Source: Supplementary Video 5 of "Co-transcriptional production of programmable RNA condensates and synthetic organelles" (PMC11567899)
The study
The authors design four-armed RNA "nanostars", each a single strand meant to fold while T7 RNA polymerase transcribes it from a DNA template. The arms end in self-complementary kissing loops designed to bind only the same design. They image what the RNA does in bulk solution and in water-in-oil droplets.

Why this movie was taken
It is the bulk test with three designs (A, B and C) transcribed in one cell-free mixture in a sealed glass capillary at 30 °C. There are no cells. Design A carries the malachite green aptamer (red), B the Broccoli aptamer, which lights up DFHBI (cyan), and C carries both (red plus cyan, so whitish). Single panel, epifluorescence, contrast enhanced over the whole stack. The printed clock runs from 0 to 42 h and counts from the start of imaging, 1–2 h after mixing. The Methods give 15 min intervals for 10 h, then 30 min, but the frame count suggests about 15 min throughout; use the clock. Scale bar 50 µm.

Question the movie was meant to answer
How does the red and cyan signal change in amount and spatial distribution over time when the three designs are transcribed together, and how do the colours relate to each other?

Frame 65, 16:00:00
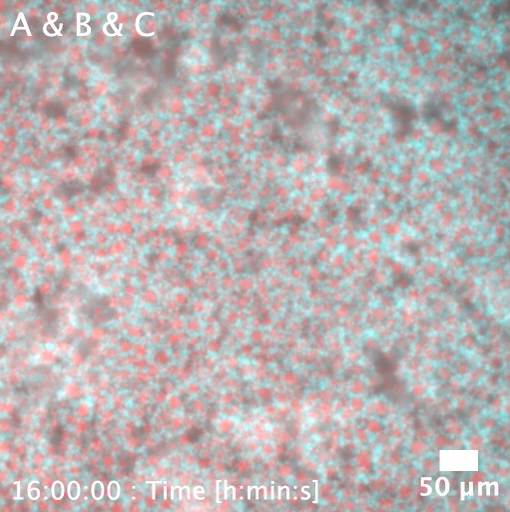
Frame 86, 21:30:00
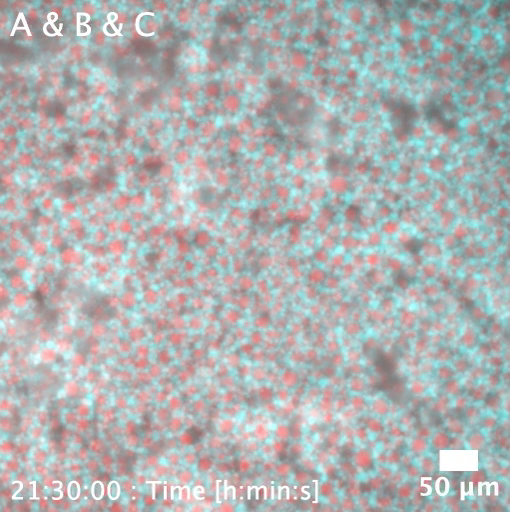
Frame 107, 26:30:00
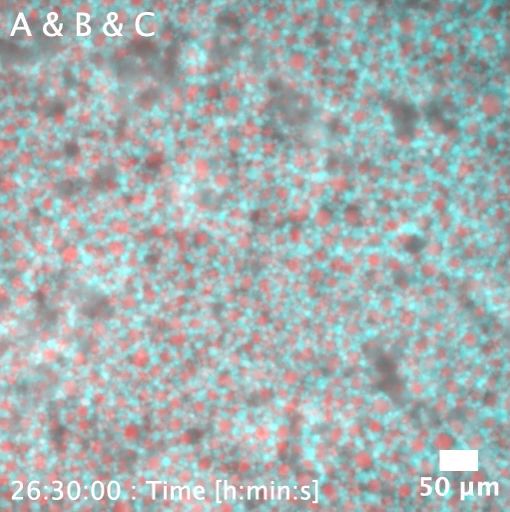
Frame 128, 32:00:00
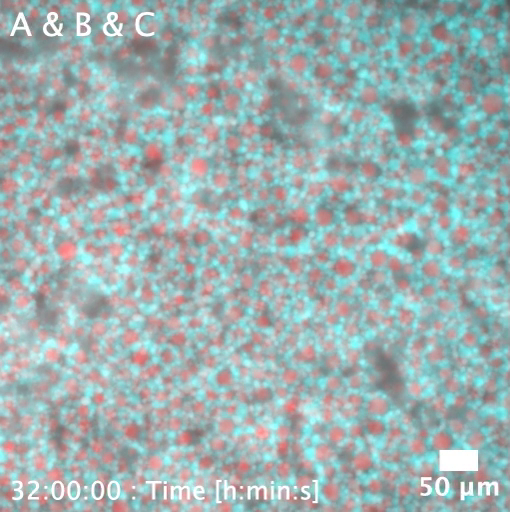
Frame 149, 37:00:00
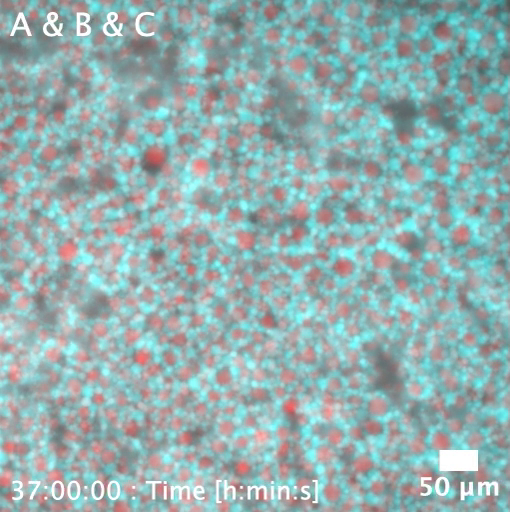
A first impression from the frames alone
A deposited two-aptamer clump seems to sort in place, reopening the gap and leaving large A bodies. Seen: the dark gap is present at 12 h and veiled by pale signal by 13 h. From roughly 19 to 24 h the veil breaks up into distinct malachite green bodies, Broccoli-rich grains and pale areas, and the dark column returns with A bodies in and above it. One of these grows in a burst at 37–40 h. Inference: the clump may have been mixed A, B and C that demixed after landing rather than pure C, and it may have supplied local A. Defocused overlap that sank into focus is the main alternative.

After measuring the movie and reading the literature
An RNA clump veils a gap without filling it
At about 12.5 h a clump of RNA casts a two-colour glow over a dark gap that stays visible beneath it, and the colours already look partly separate on arrival, so the later clearing does not show a mixed clump sorting itself out, although this spot did separate by colour unusually strongly after 24 h.

Not testable here, first: whether the clump was mixed inside, and at what depth it lay. Both need the unpublished stacks or photobleaching.

Three RNA designs condense together in a sealed capillary. The first reader saw a pale clump cover a dark gap after 12 h, break up at 19-24 h and reopen it, and suggested a mixed clump demixing in place.

The arrival is real. Between 12:00 and 12:30 one patch of about 165 by 80 µm brightens strongly in both channels. It is one of four such brightenings that I measured. From frame 42 the frames are paired, so sampling is 30 min.

The gap was not filled. Its green contrast fell only 11% and was back by 16 h, before the claimed break-up; the pattern beneath also survives (r 0.92-0.94), though red is slightly more altered than in 15 of 15 control patches. The veil then fades over a day while A-rich bodies occupy the column, as the reader said.

Was it a mixture? The light added on arrival agrees between colours at coarse scale but is, if anything, opposite at droplet scale (-0.29 against -0.19±0.08), which suggests colours already separate on arrival. This is weak: the whole field's fine pattern changed in the same interval, probably a newly chosen focal plane, since each frame is a best-focus plane. The cleaner arrival at 11 h shows the opposite sign, so that clump may have been blurred, C-rich or mixed.

Did it sort in place? Between 19 and 24 h separation is ordinary (13th of 16 controls). Between 24 and about 33 h it exceeds 16 of 16. By the reader's own test the idea is therefore not refuted, but its timing is wrong, and only two of four arrivals show the whole-run excess at the fine scale. Brighter, presumably thicker, patches do not separate more (r = -0.43), so I have no tested cause.

The two-design movie, without C, has pale two-colour areas that clear in 5 of 5 panels, so paleness requires neither C nor mixing.

The late "burst" is 1.4-fold growth over about 35-40 h: more than the median A body (1.02) but less than at least 12 of 105. The paper describes such coalescence.

The paper reports sedimentation, immiscibility, caging and slow ternary relaxation; its confocal figure shows distinct red, cyan and white bodies. I read the apparent sorting as optical overlay on ordinary coarsening (inference, about 70%), with an unexplained local excess after 24 h.

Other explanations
1. Mixed A+B+C clump demixing in place (first reader; about 12%). For: separation at 24-33 h exceeds 16 of 16 controls. Against: wrong time (not 19-24 h); added light not more alike in colour at fine scale on arrival; loops are orthogonal and condensates immiscible in the paper. Caution: an out-of-focus mixed clump would also leave fine correlation unchanged, so this is not excluded.
2. Largely C network landing (about 13%). For: C carries both aptamers and forms networks; matching outlines in both channels. Against: fine anticorrelation; composition cannot be read from display-scaled widefield light.
3. Only a focal-plane switch (about 5%). For: planes are reselected per timepoint; whole-field pattern change at f49->f51. Against: only this patch brightens strongly, and it lasts 30 h. A plane step accompanying a real arrival is likely.
For the late excess separately: 4. thicker material coarsens further, or flattening brings bodies into focus (about 30%, untested). Against: across 271 overlapping controls brighter patches separated less, r = -0.43, though brightness also follows illumination. 5. Chance location effect (about 40%): one patch picked for being striking, and arrivals disagree (fine-band percentiles 0.98, 0.94, 0.64, 0.43).
6. Clump supplied A to the growing body: untested; other A bodies grow more.

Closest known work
Nearest opened: PMC11567899 (source, passages). Same system; reports immiscible condensates, sedimentation, caging, slow ternary relaxation. Left over: a single arrival followed in time, and a local excess of colour separation at 24-33 h (1 patch). PMC11289419 (opened, passages): orthogonal RNA nanostars stay demixed, tested with pixel-ratio histograms; no landing clump. PMC10044877 (search result only): DNA droplet fusion dynamics depend on sticky ends; no ternary mix. PMC7875975 (search result only): simulated network coarsening by mechanical relaxation; no nucleic acids.

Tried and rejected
Lateral drift at the arrival: fitted far-field shift below 0.1 px. Column or large body alone driving the late separation: it persists without each. Defocus fit of the whole-field change: Laplacian coefficient about 0.45-0.47, three to six times that of neighbouring intervals, but only 3-5% of variance explained, so a plane switch is likely, not proven. Light conservation as proof of sinking: fails in green and in the second arrival. Automatic search for arrivals in S3: it gave candidates that I did not confirm as arrivals, so I used the two-colour fraction. Local brightness as a thickness proxy: wrong sign, r = -0.43.

